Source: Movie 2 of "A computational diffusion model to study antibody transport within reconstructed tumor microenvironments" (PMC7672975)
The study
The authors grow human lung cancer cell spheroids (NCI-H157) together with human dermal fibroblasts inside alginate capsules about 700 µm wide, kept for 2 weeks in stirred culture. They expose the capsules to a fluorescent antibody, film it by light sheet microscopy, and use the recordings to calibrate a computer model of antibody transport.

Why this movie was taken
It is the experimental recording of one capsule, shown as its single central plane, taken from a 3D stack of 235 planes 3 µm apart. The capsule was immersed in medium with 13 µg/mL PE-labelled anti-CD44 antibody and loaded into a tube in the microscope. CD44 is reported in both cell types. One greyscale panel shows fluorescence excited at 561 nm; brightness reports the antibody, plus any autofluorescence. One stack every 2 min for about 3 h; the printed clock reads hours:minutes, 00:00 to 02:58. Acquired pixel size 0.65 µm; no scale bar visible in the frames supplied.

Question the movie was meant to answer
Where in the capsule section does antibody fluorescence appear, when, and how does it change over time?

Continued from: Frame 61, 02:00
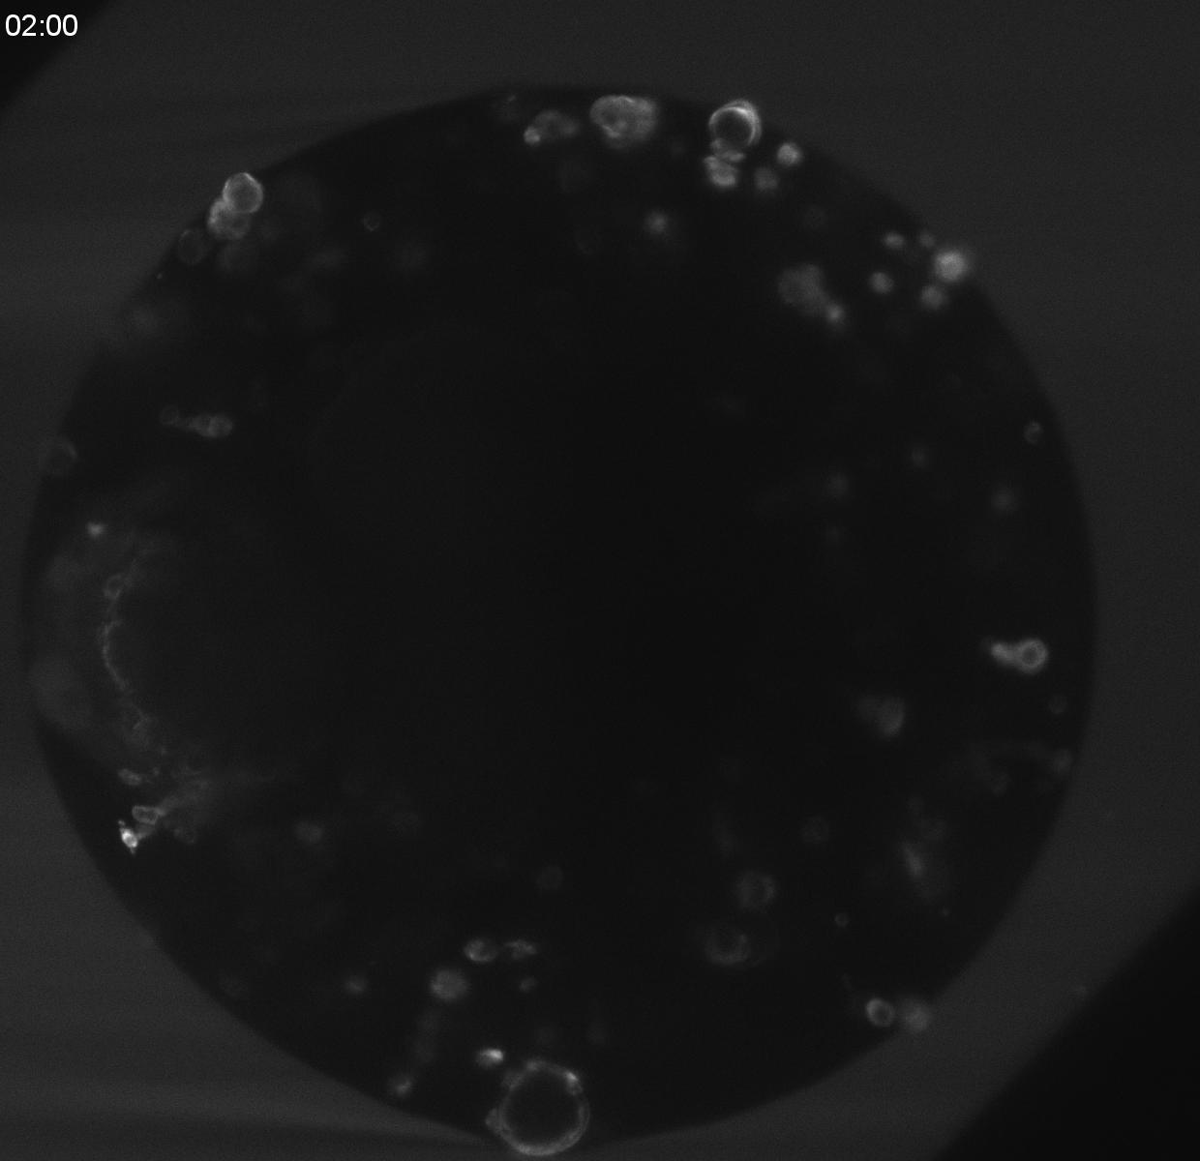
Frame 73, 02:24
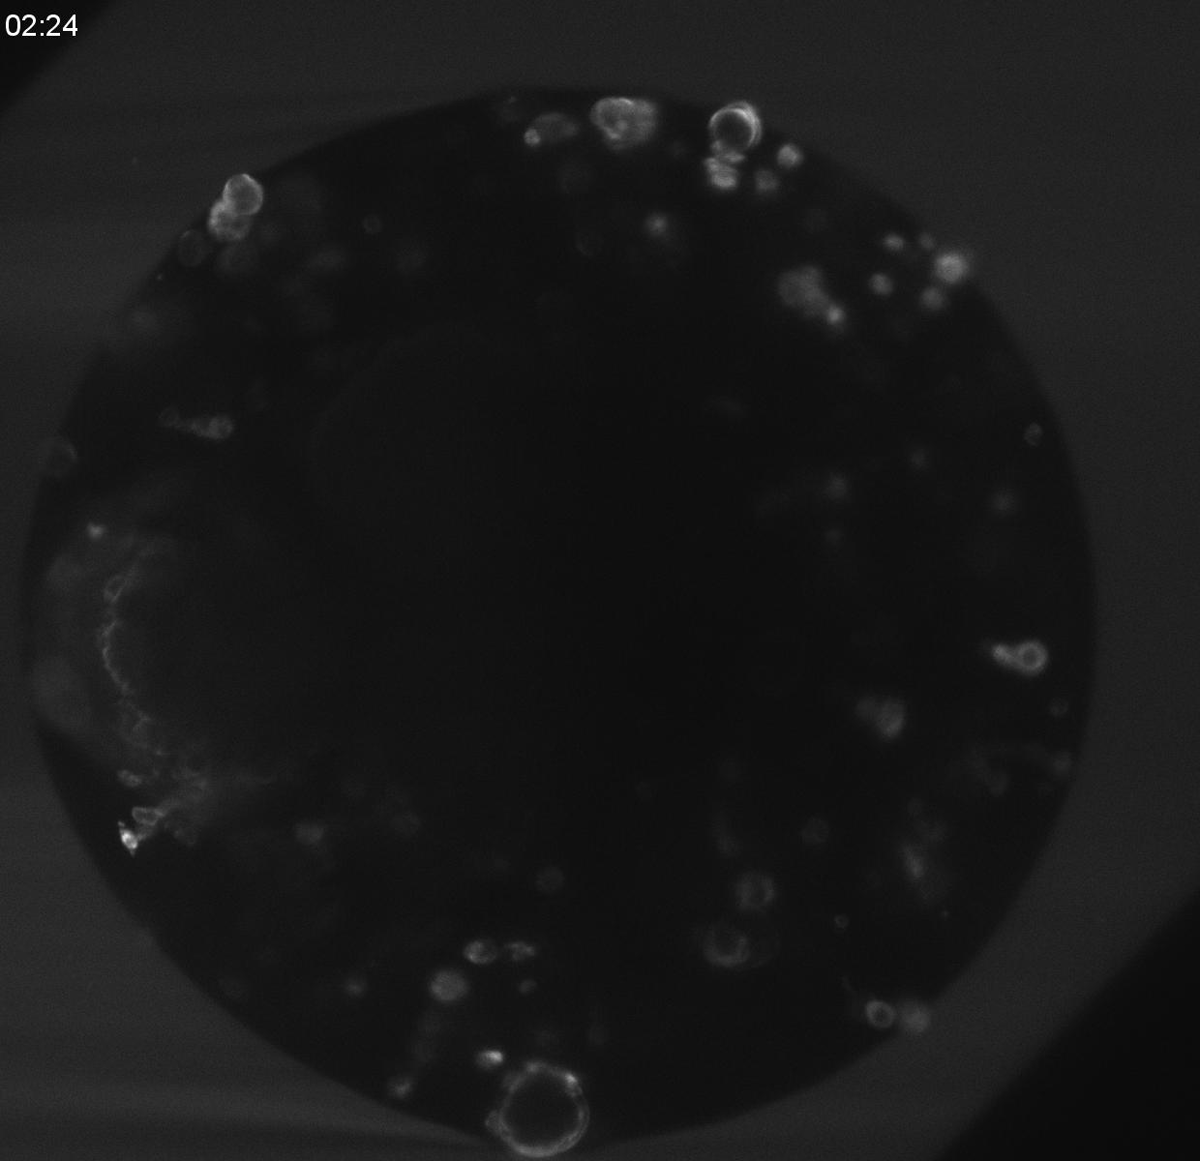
The capsule is still loading antibody, not settling into a steady state. Only the single-cell-sized rim spots hold constant. The 55 µm shell and most multicellular rim bodies keep brightening, the cluster behind the rim gains about a quarter, and spots 150 µm and deeper gain about a third, so CD44 there is far from saturated and supply remains limiting.

The curved strand on one flank is more continuous, with small cell-like outlines along it, and the layer outside it now outshines the medium. That further favours the labelled outer face and coat of a large multicellular mass over a single fibroblast process.

About 145 µm in, a very faint, broad arc is clearer than at 02:00. It follows the outward side of a rounded body that glowed weakly before any antibody could have reached it, so it is probably the surface of a large spheroid beginning to bind antibody; scattered light could still add to so weak a signal. If so, the rest of that spheroid holds cells that antibody has barely reached.

The rim shell stays unfilled, and away from the flank the gel boundary stays sharp, so limited entry into the alginate probably still restricts supply.

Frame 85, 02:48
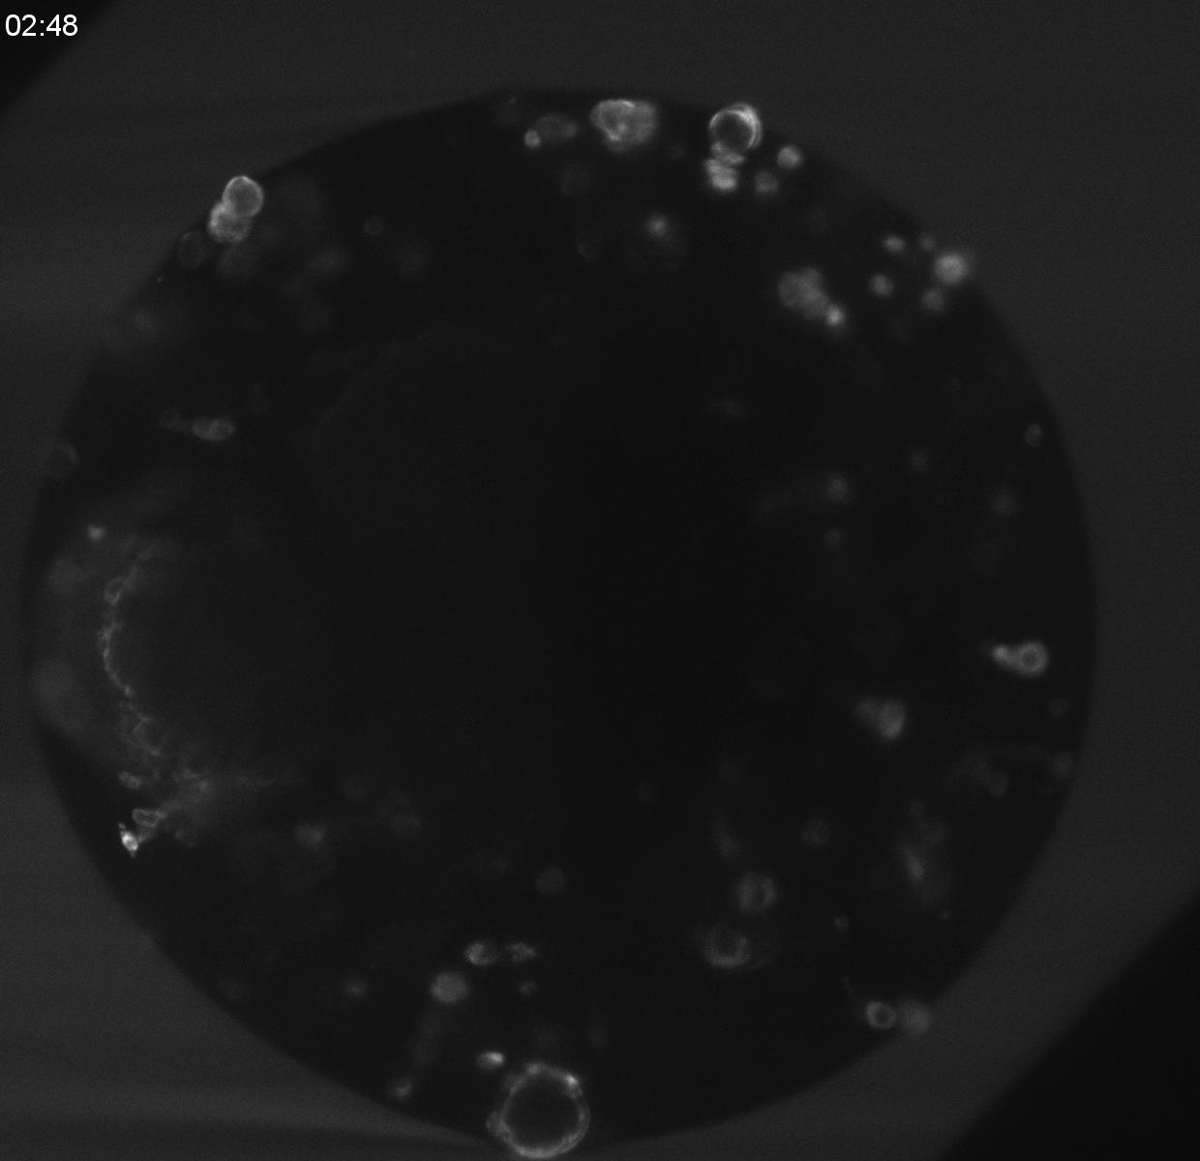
Antibody is still arriving at the deepest CD44-bearing structures and is still being captured at the rim. The broad arc about 145 µm in is distinctly stronger and has stayed on the outward side of the same rounded body. Its steady gain fits antibody binding better than constant autofluorescence, and its convex side faces the capsule edge, as expected if the outward-facing surface of a large spheroid meets antibody first. Scattered light alone is unlikely to build so narrow a line.

On the opposite side, the elongated body and short streak about 175–190 µm in gain by roughly a third, and a very faint ring about 45 µm wide is just discernible some 205 µm in. It may be another small spheroid with antibody only on its surface. Rings and clusters 105–130 µm in also keep climbing.

The cluster behind the rim gains about a fifth, and the multicellular rim bodies gain more slowly, except the 55 µm shell, which keeps its earlier pace and remains empty inside. Single-cell-sized rim spots are unchanged. After almost three hours, restricted entry plus capture on the way in probably still leaves the centre almost without antibody, though weak detection at depth could hide a little.

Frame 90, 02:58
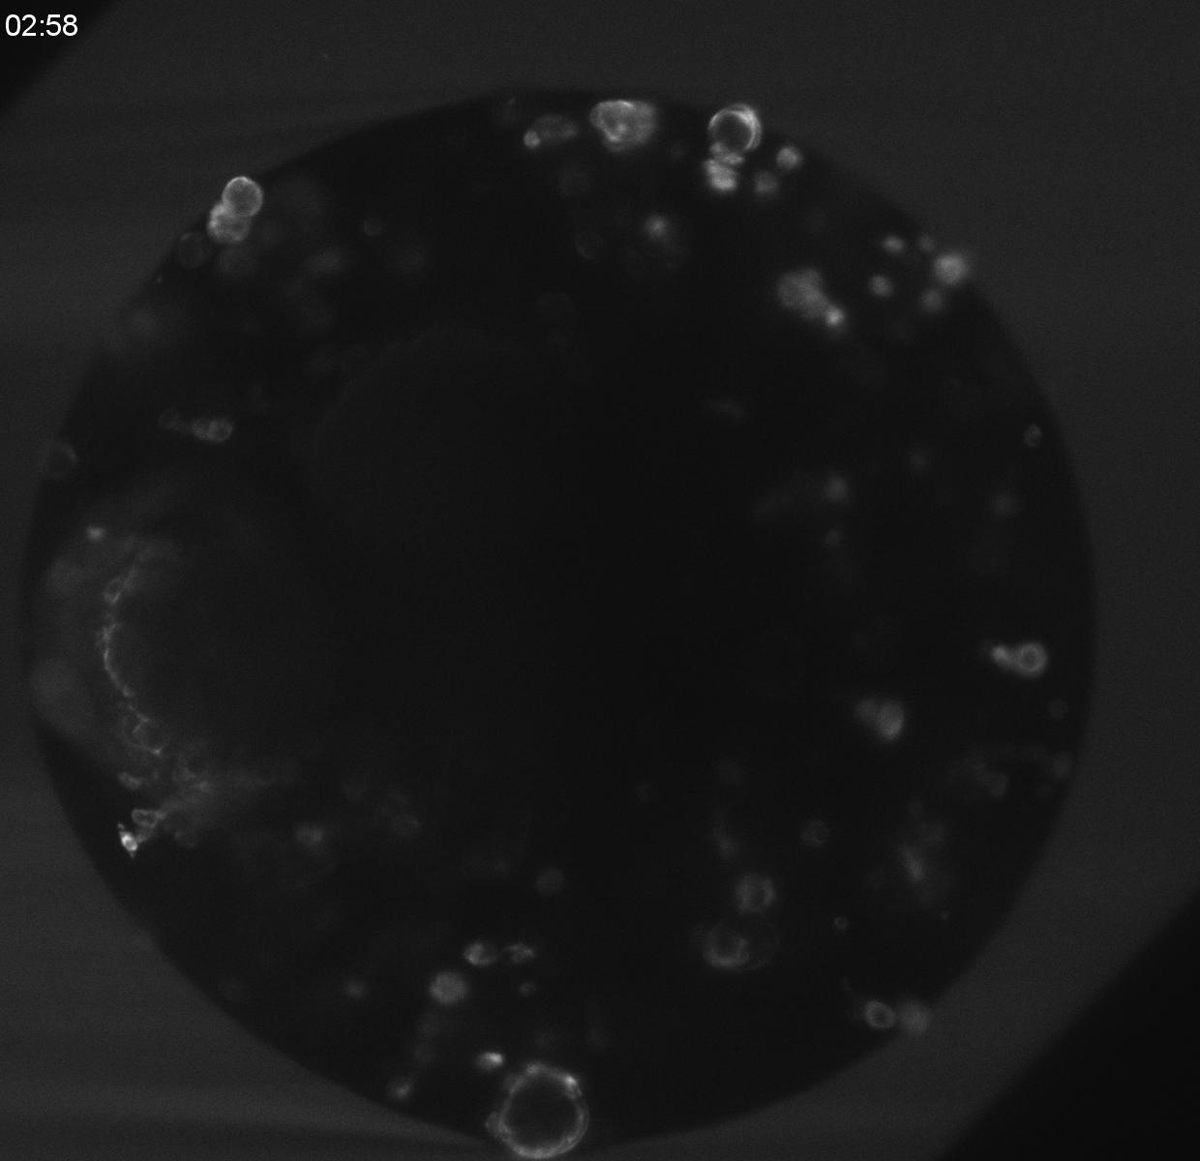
Over these last ten minutes the capsule is still taking up antibody, although the change is small enough to be hard to see between single frames. Averaged over the section, the signal rises about as much as in the previous ten minutes, while the medium stays level or falls slightly, so cells are binding more rather than the field simply brightening. The 55 µm shell keeps its earlier pace, and the rings 105–130 µm deep also gain. Small rim cells keep a constant membrane label. The weakest deep spots and the elongated body change too little over so short a time to judge. The faint arc persists in place, which fits a real spheroid surface.

After almost three hours, antibody is concentrated on scattered cells, on multicellular bodies in the outer zone and on the outward faces of larger masses, while the gel stays darker than the medium. Uptake has not reached equilibrium. Partial exclusion by the alginate, together with CD44 capture on the way in, probably explains this. The movie cannot separate their contributions. Large spheroid-like bodies occupy part of the dark interior, so darkness there is not simply absence of cells; it could mean no antibody, no accessible CD44 or poor detection.

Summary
The antibody can reach the CD44-bearing cells only by diffusing from the medium, and cells that capture it become brighter than their surroundings. At 00:00 only a few rim cells were faintly labelled, and at least three large rounded bodies inside glowed weakly, probably spheroids seen by autofluorescence or scattered light. By 00:24 many rim cells outshone the medium, with membrane rings on single cells and a shell around one 55 µm cluster. From 00:24 to 01:36 label filled in among cells behind the rim, each brightening in place. From about 00:48 uptake split by structure: single-cell-sized rim spots levelled off, while multicellular bodies at the rim kept gaining long after, and the 55 µm shell was still gaining at 02:58. Inner structures gained throughout, including a curved, cell-lined surface on one flank and a faint arc about 145 µm in, on the outward side of one of the bodies seen at the start. The capsule had not reached steady state by 02:58. Most of the gel stayed darker than the medium, so partial exclusion of the conjugate by alginate, together with CD44 capture, probably limited deeper labelling.

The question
Antibody fluorescence appears first on scattered cells at the capsule edge (00:00–00:24), then on cells and clusters down to about 130–150 µm (mostly 00:24–01:12), and last, weakly, on structures about 150–190 µm in, with traces near 200 µm (from about 00:50, clear by 02:00–02:48). It accumulates on cell surfaces and the outward faces of larger masses rather than advancing as a smooth front through the gel, and total uptake is still rising at the end. The centre shows no distinct label. The movie answers where and when detectable fluorescence appears clearly for the outer zone, but only partly for the interior: without a cell marker, control antibody or depth correction, darkness could mean no antibody, no accessible CD44, few cells or poor detection.

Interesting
1. Rim neighbours diverge by size. Between 01:36 and 02:48 single-cell-sized rim spots mostly stay level, a few dimming slightly, while multicellular bodies at the same depth gain roughly half again. The whole-capsule projection movie shows the same split, so a shift of the imaged plane is unlikely to explain it. Single cells may saturate early while packed cells fill slowly; internalisation, shedding or CD44 level could also differ. Track cells in 3D with a pH-sensitive antibody label, a CD44 calibration and a bleaching control.

2. The 55 µm rim shell brightens almost linearly for three hours yet stays empty inside. It could be a hollow, cyst-like spheroid or a solid one whose surface traps antibody. The pattern is clear, its cause is not. Stain nuclei and CD44 in sections, and compare a non-binding isotype antibody.

3. On the flank with the curved surface, the zone between it and the capsule edge first matches and then outshines the medium. More permeable alginate alone could at most equal the bath, so something there holds antibody: probably a coat of cells or matrix around a large spheroid, perhaps fibroblasts. Out-of-focus label contributes, so confidence is moderate. Test with a fibroblast marker, a hyaluronan stain and size-matched fluorescent dextran.

